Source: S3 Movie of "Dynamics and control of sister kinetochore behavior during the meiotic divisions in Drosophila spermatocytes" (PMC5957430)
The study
The authors optimized live imaging of Drosophila melanogaster spermatocytes, kept in culture medium as released cysts, so that kinetochores can be tracked in 3D through both meiotic divisions and compared between normal and genetically or drug-perturbed cells.

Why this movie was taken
It is the unperturbed reference for meiosis I (no mutation, RNAi or drug described). The cell expresses Mis12-EGFP (a kinetochore protein; green) and His2Av-mRFP (histone, marks chromosomes; magenta). A cell entering meiosis I has four bivalents (XY, 2, 3, 4), with two kinetochores tracked per bivalent. Single panel; deconvolved maximum projections of 45 planes 300 nm apart, stated interval 10 s. The printed clock (h:min:s) starts at 0:00:00 in the first frame; the last supplied frame reads 0:20:53. Scale bar 3 µm. The sequence plays twice: first plain, then with kinetochores colored by chromosome (X bright red, Y light red, 2 yellows, 3 blues, 4 greens) and comet tails colored by speed, blue slow to red fast.

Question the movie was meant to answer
How do the kinetochores of each chromosome move during a normal meiosis I, and with what timing and speed?

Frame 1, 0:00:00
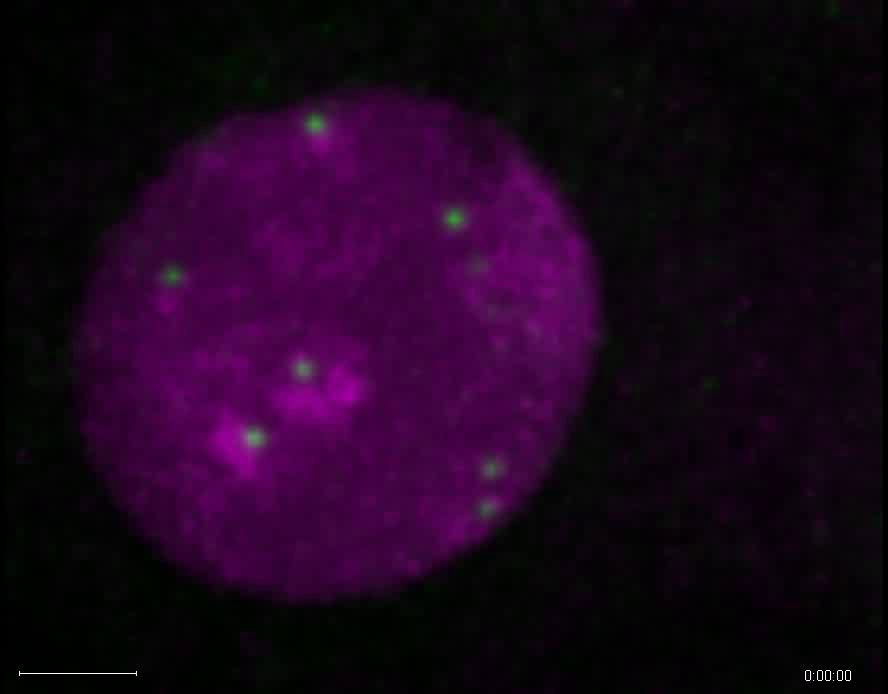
This is a primary spermatocyte nucleus about to attempt a segregation without crossovers. Drosophila males lack recombination and a synaptonemal complex. From other work, homologs are held together by conjunction proteins such as SNM and MNM, with the XY pair joined mainly at its rDNA. In meiosis I, the two sister kinetochores of each homolog normally act as one unit and attach to the same pole, while the homologous unit attaches to the opposite one. Tension across the bivalent stabilises correct attachments, wrong ones are released and retried, and loss of conjunction at anaphase I lets homologs part. Tracking Mis12-EGFP in this unperturbed cell will show when and how fast each bivalent does this.

The cell is now in late prophase I, before spindle capture. His2Av-mRFP fills a sharply bounded nucleus about 13 µm across, so the nuclear envelope is probably still a working barrier retaining a soluble histone pool. Condensation is only partial, with a few denser chromatin masses, two of them beside Mis12 spots. I count seven clear Mis12 spots and one faint one, matching two per bivalent, so sisters are unresolved. The spots are scattered, several near the nuclear periphery, and most homologous partners cannot be identified from this projection alone, which also hides separation in depth.

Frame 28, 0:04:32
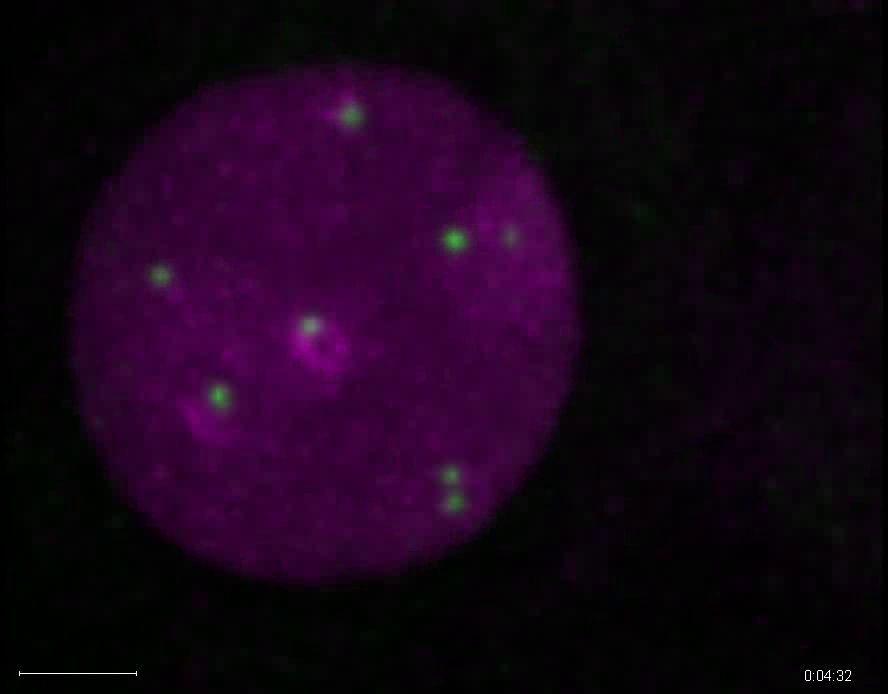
The spermatocyte is still in late prophase I, and its kinetochores show no sign of spindle capture over these four and a half minutes. His2Av-mRFP stays inside a sharp nuclear boundary, so the envelope probably still holds back the soluble histone pool.

All eight Mis12 spots remain single and keep their neighbourhoods, wandering by about a micron, with no fast poleward run. The two spots near the nuclear edge stay between about 0.6 and 1.4 µm apart while repeatedly changing orientation, and the other close pair approaches and parts again. This suggests tethered, thermally or cytoskeletally jostled chromatin rather than stable bipolar pulling.

One slower trend stands out: the two kinetochores beside dense chromatin drift from about 1.8 to 2.9 µm apart after the first 1.5 minutes, each keeping its mass. That probably reflects chromatin rearrangement within the nucleus, and the projection cannot show whether they are homologs. The central mass has tightened into a small ring-like clump, consistent with gradual condensation.

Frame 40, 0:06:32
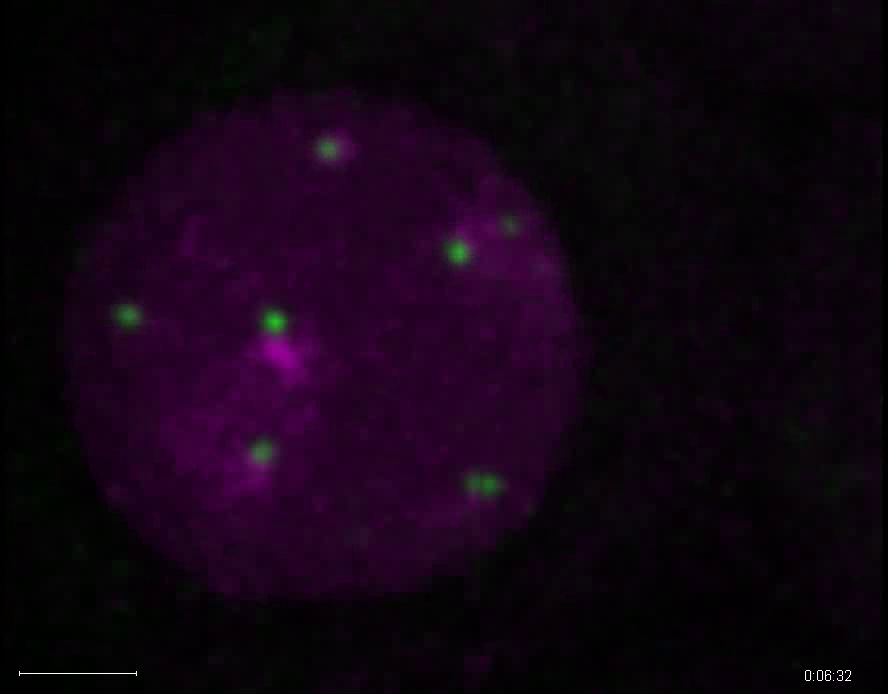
The spermatocyte is probably beginning nuclear envelope breakdown. Soluble His2Av-mRFP fades through the nucleoplasm, most clearly after about 0:05:30, and the nuclear boundary softens while the nucleus stays about 13 µm across. The chromatin beside the central kinetochore remains bright, so bleaching alone is a poor explanation. The histone background outside the nucleus, which had been falling slowly, turns and rises faintly over the same minute, as expected if free histone is leaking through a newly permeable envelope into a much larger cytoplasm. Some may also be loading onto condensing chromosomes. That central chromatin has closed from a ring into a compact clump, supporting continued condensation.

The kinetochores show no convincing spindle capture yet: all eight Mis12 spots stay single and in their neighbourhoods. The close pair near the nuclear edge keeps reorienting and remains within about 1 µm, often much closer, without sustained stretching. The pair that I described as slowly drifting apart closes to about 1.8 µm at 0:05:32, then reopens to 3.3 µm, so that was fluctuation rather than a steady trend.

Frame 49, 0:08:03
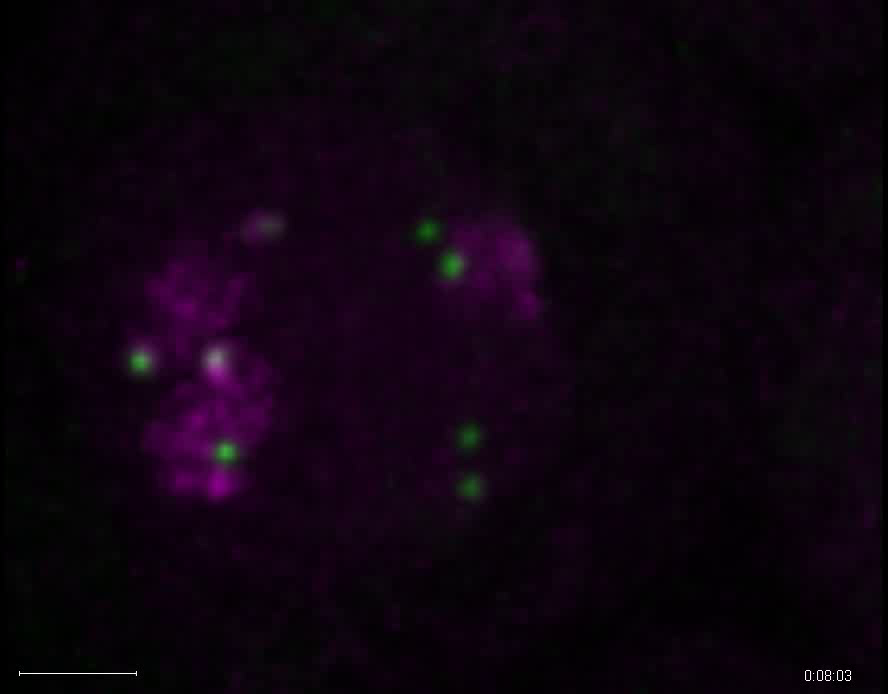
The spermatocyte has now very probably lost nuclear compartmentalization. Soluble His2Av-mRFP drains mainly between 0:06:43 and 0:07:43, while chromosomal signal strengthens, which supports the earlier reading of envelope permeabilization over bleaching. Faint traces of the nuclear outline remain; in other work, fly spermatocytes keep membranes around the spindle. The remaining chromatin resolves into two adjoining masses and a third near the opposite edge. Three large masses fit the known 2, 3 and XY territories, but their identities are uncertain here.

Kinetochores become more mobile, probably as microtubules gain access. The uppermost one travels about 2.4 µm in a minute, carrying a small chromatin body toward the paired masses; condensation could contribute. The close pair stretches to about 1.3 µm, collapses to 0.5 µm, then reopens after turning roughly 90°. If these are homologs, that suggests early, unstable attachment, although freer motion or depth changes could look similar. All eight Mis12 spots stay single, and no bivalent yet shows stable biorientation.

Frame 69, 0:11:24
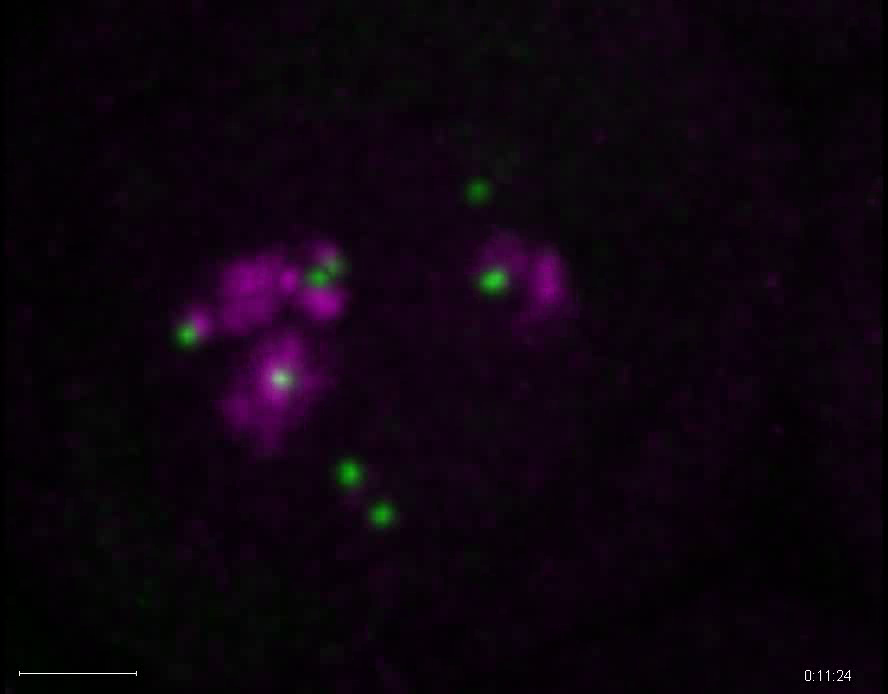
The spermatocyte is now in early prometaphase I, with microtubules probably beginning to move whole bivalents and pull individual kinetochores. The lower Mis12 pair crosses about 2.8 µm toward the large chromatin masses between 0:08:33 and 0:10:54. It turns on the way but stays 0.9 to 1.6 µm apart, so these kinetochores are probably linked homologs. Their barely detectable His2Av suggests the tiny fourth chromosome.

Beside the isolated chromatin mass, the other close pair fluctuates between overlap and about 1.4 µm, then abruptly opens to 2.3 µm. One kinetochore moves about 1.5 µm in 30 s, roughly 3 µm/min, while its partner stays put. This is the clearest sign yet of spindle pulling, but one stretch does not establish stable biorientation.

Among the adjoining masses, the central kinetochore carries its dense chromatin toward the uppermost one, ending about 0.5 µm away in projection; their pairing remains unresolved. Chromatin compacts further, but the bivalents remain scattered, without congression.

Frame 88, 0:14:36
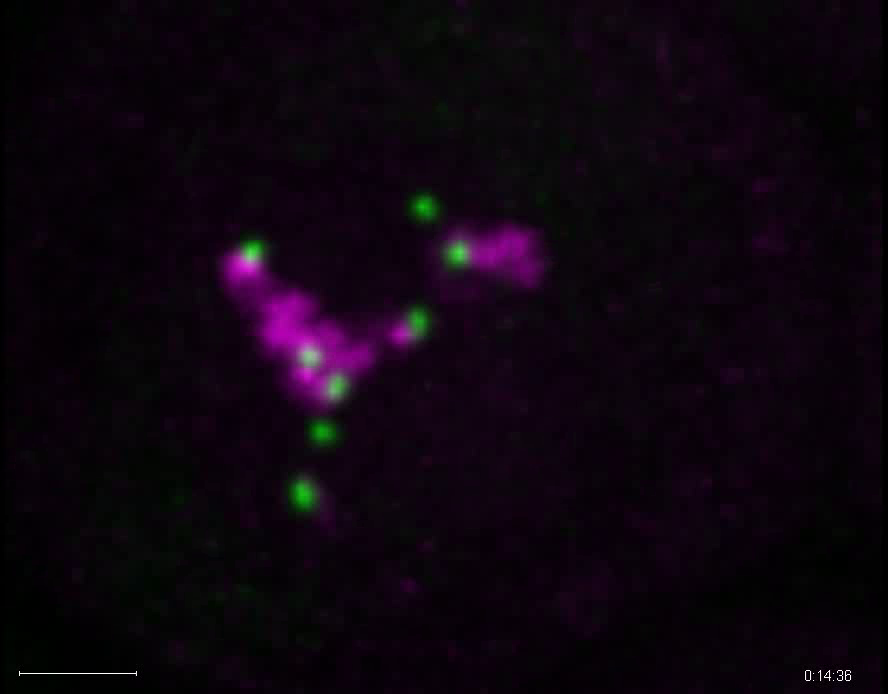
The spermatocyte is in active prometaphase I, and its bivalents are testing and losing attachments. The pair beside the isolated chromatin mass relaxes from 2.3 to about 1 µm by 0:13:05, then turns and reopens to about 1.4 µm, so its earlier stretch was not stable biorientation. The probable fourth-chromosome pair also swivels, between about 0.7 and 1.7 µm, then moves up close to the main chromatin.

The two adjoining masses merge into one compact clump bearing four kinetochores, probably two bivalents clustered together. Then, between 0:14:05 and 0:14:36, two of these kinetochores are pulled apart from about 2 to 4.6 µm, each moving at nearly 3 µm/min and drawing out a chromatin tip. Passive drift would not stretch chromatin this way, so opposing microtubule pulls are likely. If the two are homologs, conjunction is holding under tension; if not, the neighbouring bivalents are being pulled past each other. Nothing is aligned yet, and all sisters remain unresolved.

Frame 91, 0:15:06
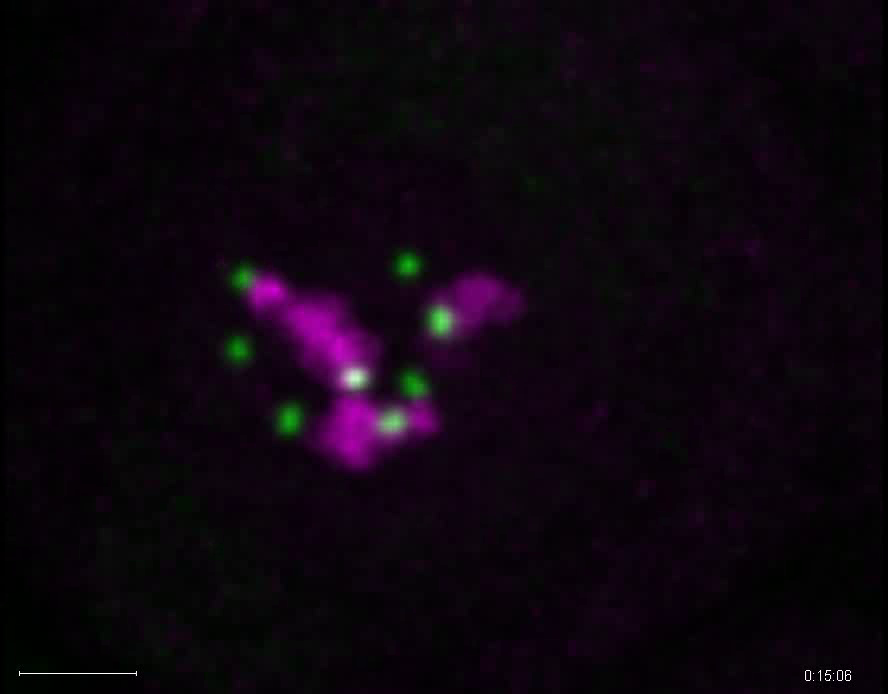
The spermatocyte is sorting its tangled bivalents: one comes under tension while its neighbour loses it. The merged chromatin clump separates into two bodies. One is a rod with a Mis12 spot near each end, and these spots stretch steadily from about 3.1 to 3.8 µm apart, as expected for homologs pulled toward opposite poles while conjunction holds. In the other body, the two kinetochores collapse from about 2.8 to 1.1 µm within 20 s and the chromatin rounds up, probably recoiling after a microtubule attachment was lost. The 4.6 µm pair I described last time therefore probably belonged to different bivalents pulled past each other.

The probable fourth-chromosome pair sweeps around the chromatin; its leading kinetochore covers about 3 µm in 30 s (6 µm/min) and its partner about 2 µm. This tiny bivalent is probably being dragged by one dominant attachment. The isolated bivalent moves about 1.5 µm toward the others, its kinetochores closing to 0.9 µm before reopening to 1.7. Congression is starting, but no common plate exists.

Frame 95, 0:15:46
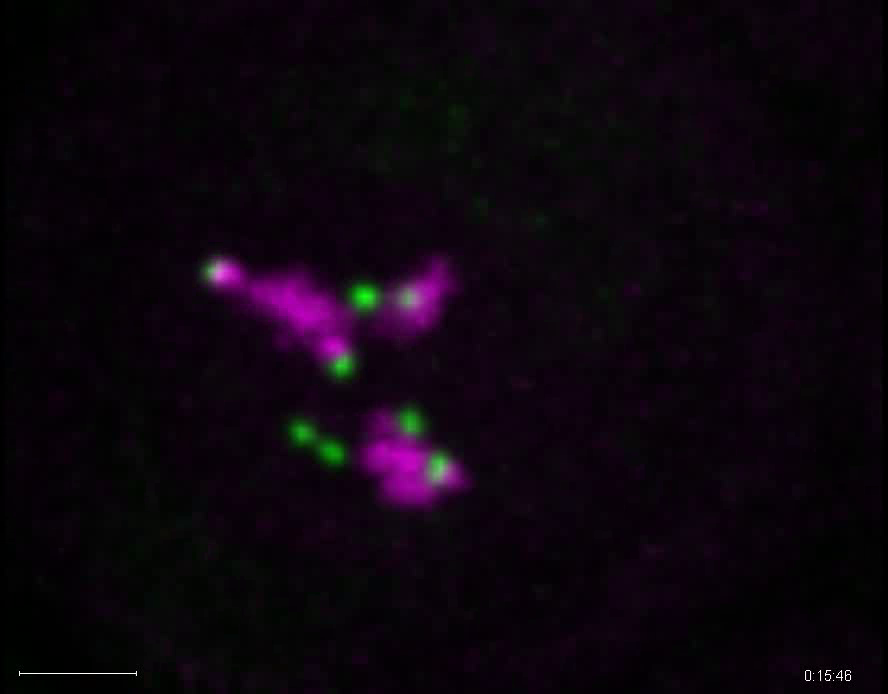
The spermatocyte now has one bivalent held under tension while the other three are still searching. The rod-shaped bivalent keeps a Mis12 spot at each end, 3.6 to 4.3 µm apart throughout, with its chromatin drawn toward both ends. This persistence strengthens the case for biorientation with conjunction holding. It also pulls clear of the neighbouring bivalent, which shifts about 1.5 µm away and turns, its kinetochores only 1.1 to 1.7 µm apart, so that body has not regained sustained tension.

The probable fourth-chromosome pair stays 1.8 to 2.2 µm apart, then closes to 0.9 µm in the last 10 s as the trailing kinetochore jumps about 1.2 µm (7 µm/min) after its partner. This fits recoil after a holding attachment was released, though motion in depth could contribute.

The formerly isolated bivalent moves about 1 µm toward the rod with its kinetochores leading and chromatin trailing, their spacing falling from 1.8 to about 1 µm. Both may be pulled the same way, an orientation that would need correction.

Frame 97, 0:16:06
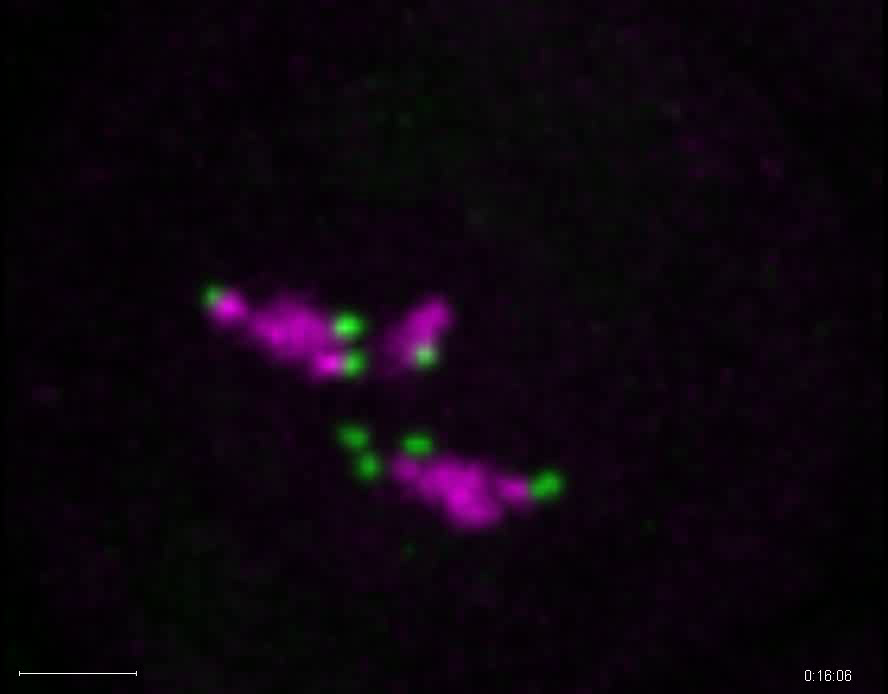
The spermatocyte now has a second bivalent apparently coming under opposing tension, while its bivalents turn toward a shared axis. In the bivalent that had recoiled and shifted away from the rod, the outer kinetochore runs about 2.8 µm in 20 s (over 8 µm/min) away from its partner, which moves much less. Their separation grows from about 1.4 to 3.4 µm and chromatin is drawn into a tip behind the runner. A new microtubule capture toward the opposite pole probably restored the tension this bivalent had lost.

The rod-shaped bivalent stays stretched near 3.9 µm and rotates until its kinetochore axis is roughly parallel to this one. The formerly isolated bivalent also widens, from about 1.2 to 2.1 µm, along a similar direction. One of its kinetochores now overlaps the rod's inner end, and its chromatin hangs beside the other kinetochore rather than being drawn out between them. It may be leaving the suspected same-way orientation, but it shows no clear tension yet. The common direction of all three probably reflects the spindle axis.

The probable fourth-chromosome pair travels about 1.3 µm together, still under 1 µm apart and off-axis, so it lacks sustained tension. No common plate has formed.

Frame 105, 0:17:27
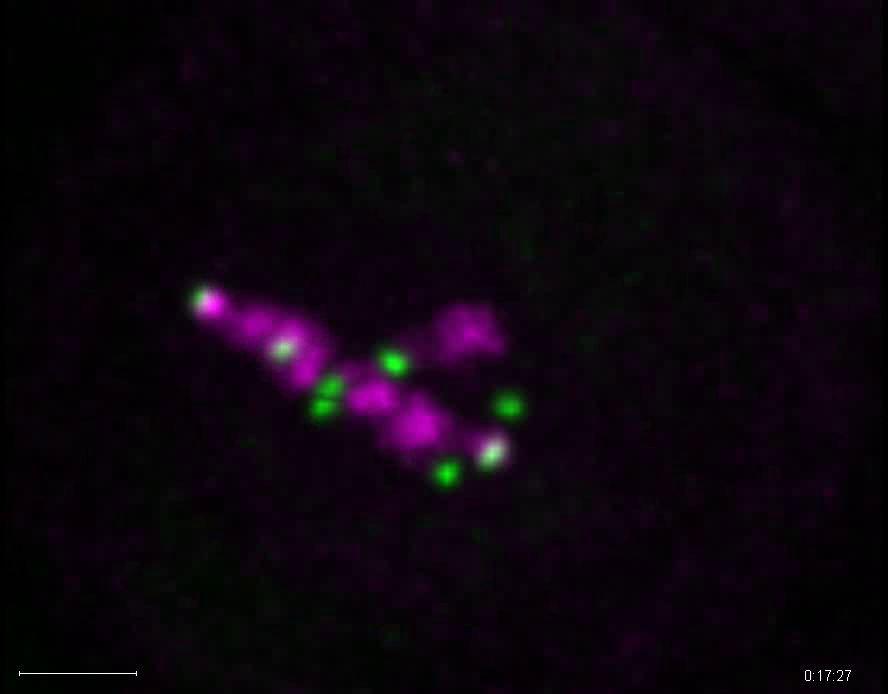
The spermatocyte is approaching its first shared bipolar arrangement: all four bivalents now appear to have kinetochores facing opposite ways along roughly parallel axes. The bivalent that had just been stretched gets there by a detour. Its chromatin recoils and rounds up by 0:16:16 as its outer kinetochore jumps back about 1.4 µm, probably after an attachment failed. By 0:16:46 it is stretched again, with chromatin drawn toward both ends and its kinetochores perhaps 5.5 µm apart.

The rod-shaped bivalent keeps its length near 4 µm, but its inner end overlaps this restretched neighbour, whose inner kinetochore probably slides past it toward the rod's outer pole. The formerly isolated bivalent widens unevenly from 2.1 to 3.1 µm while its chromatin hangs to one side, so its two homologs now seem to be pulled apart without their chromatin lying squarely between them. The probable fourth-chromosome pair, mixed with others until 0:16:36, opens from about 2 to 3.6 µm, its first clear sign of opposing pull. Bivalents remain staggered along the axis rather than aligned in a plate, and nothing indicates anaphase.

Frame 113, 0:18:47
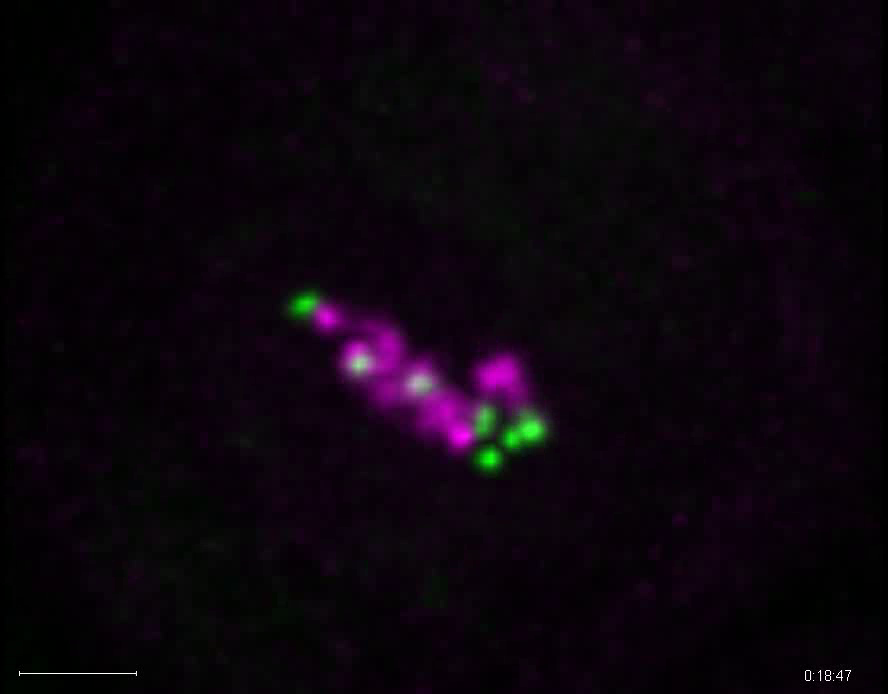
The spermatocyte has not held the bipolar arrangement I described: one bivalent loses tension while the two other large ones draw closer together. In the bivalent whose chromatin hangs to one side, the kinetochores close from about 3.1 to 0.9 µm between 0:17:27 and 0:18:07. Both then sit on the same side of its chromatin. One attachment was probably released, leaving both homologs facing the same pole.

The kinetochore count supports this. By 0:18:17 five Mis12 spots crowd one end of the array and three the other, where full biorientation would give four and four.

The other two large bivalents slide from nearly end to end into overlap, shortening the shared chromatin column from about 7.5 to 5 µm, as congression would. The outermost kinetochore moves inward about 2.9 µm in 40 s (over 4 µm/min) and continues past its neighbour, which then takes over the end and draws out its own thin chromatin tip. So one bivalent is relaxing inward while the other is pulled toward the pole. The probable fourth-chromosome pair is hard to follow, but a kinetochore without visible chromatin overshoots the crowded end at 0:17:57, so that bivalent is probably being stretched rather than slack. Persistent reorientation argues against imminent anaphase.

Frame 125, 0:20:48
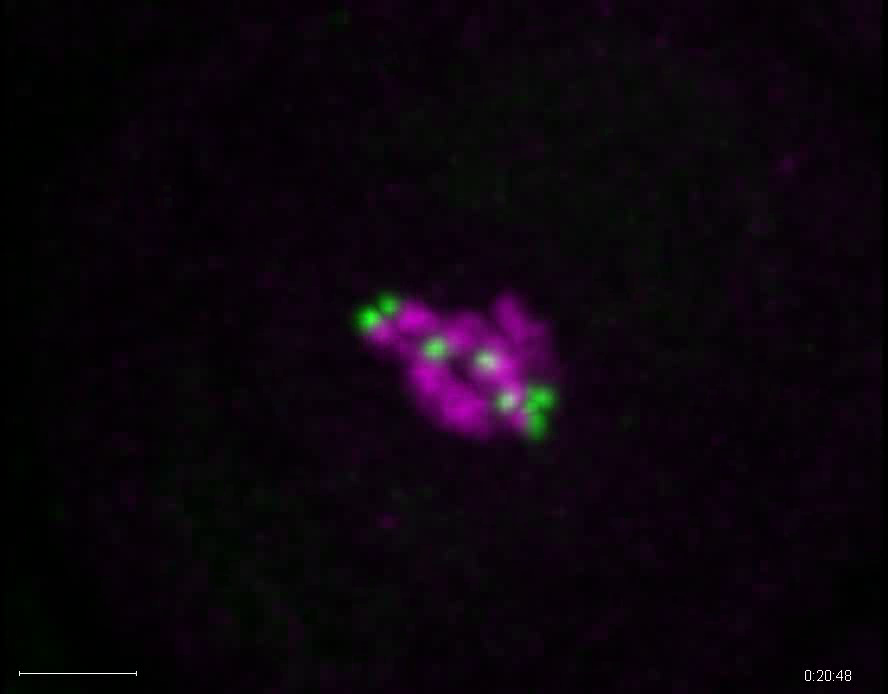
The spermatocyte is packing its bivalents together sideways, the clearest congression so far, while the misoriented bivalent probably turns to face both poles. The kinetochore array first stays stretched, about 6.6 µm long at 0:19:27, then shortens to about 5.1 µm. Over those 80 s the outermost kinetochore moves inward about 2.7 µm (2 µm/min). Meanwhile the two overlapping large bivalents broaden from a narrow column into roughly parallel bodies around a gap, as expected if opposing pulls are coming closer to balance.

The crowded end, which held five kinetochores, loses one. From about 0:19:17 a kinetochore beside the side-hanging bivalent moves slowly inward, and by 0:20:28 it stands near the middle of the array, about 2 µm from the outer kinetochore that is probably its partner. Four spots then remain at the crowded end. The side-hanging bivalent draws closer and its chromatin lengthens, so its homologs are probably reorienting toward opposite poles, though no strong stretch proves this yet.

At the other end a second kinetochore joins the outermost one by 0:19:48 and stays about 0.5 µm away. Eight Mis12 spots can still be counted, so two bivalents probably share that poleward orientation rather than sisters splitting. Nothing indicates homolog separation.

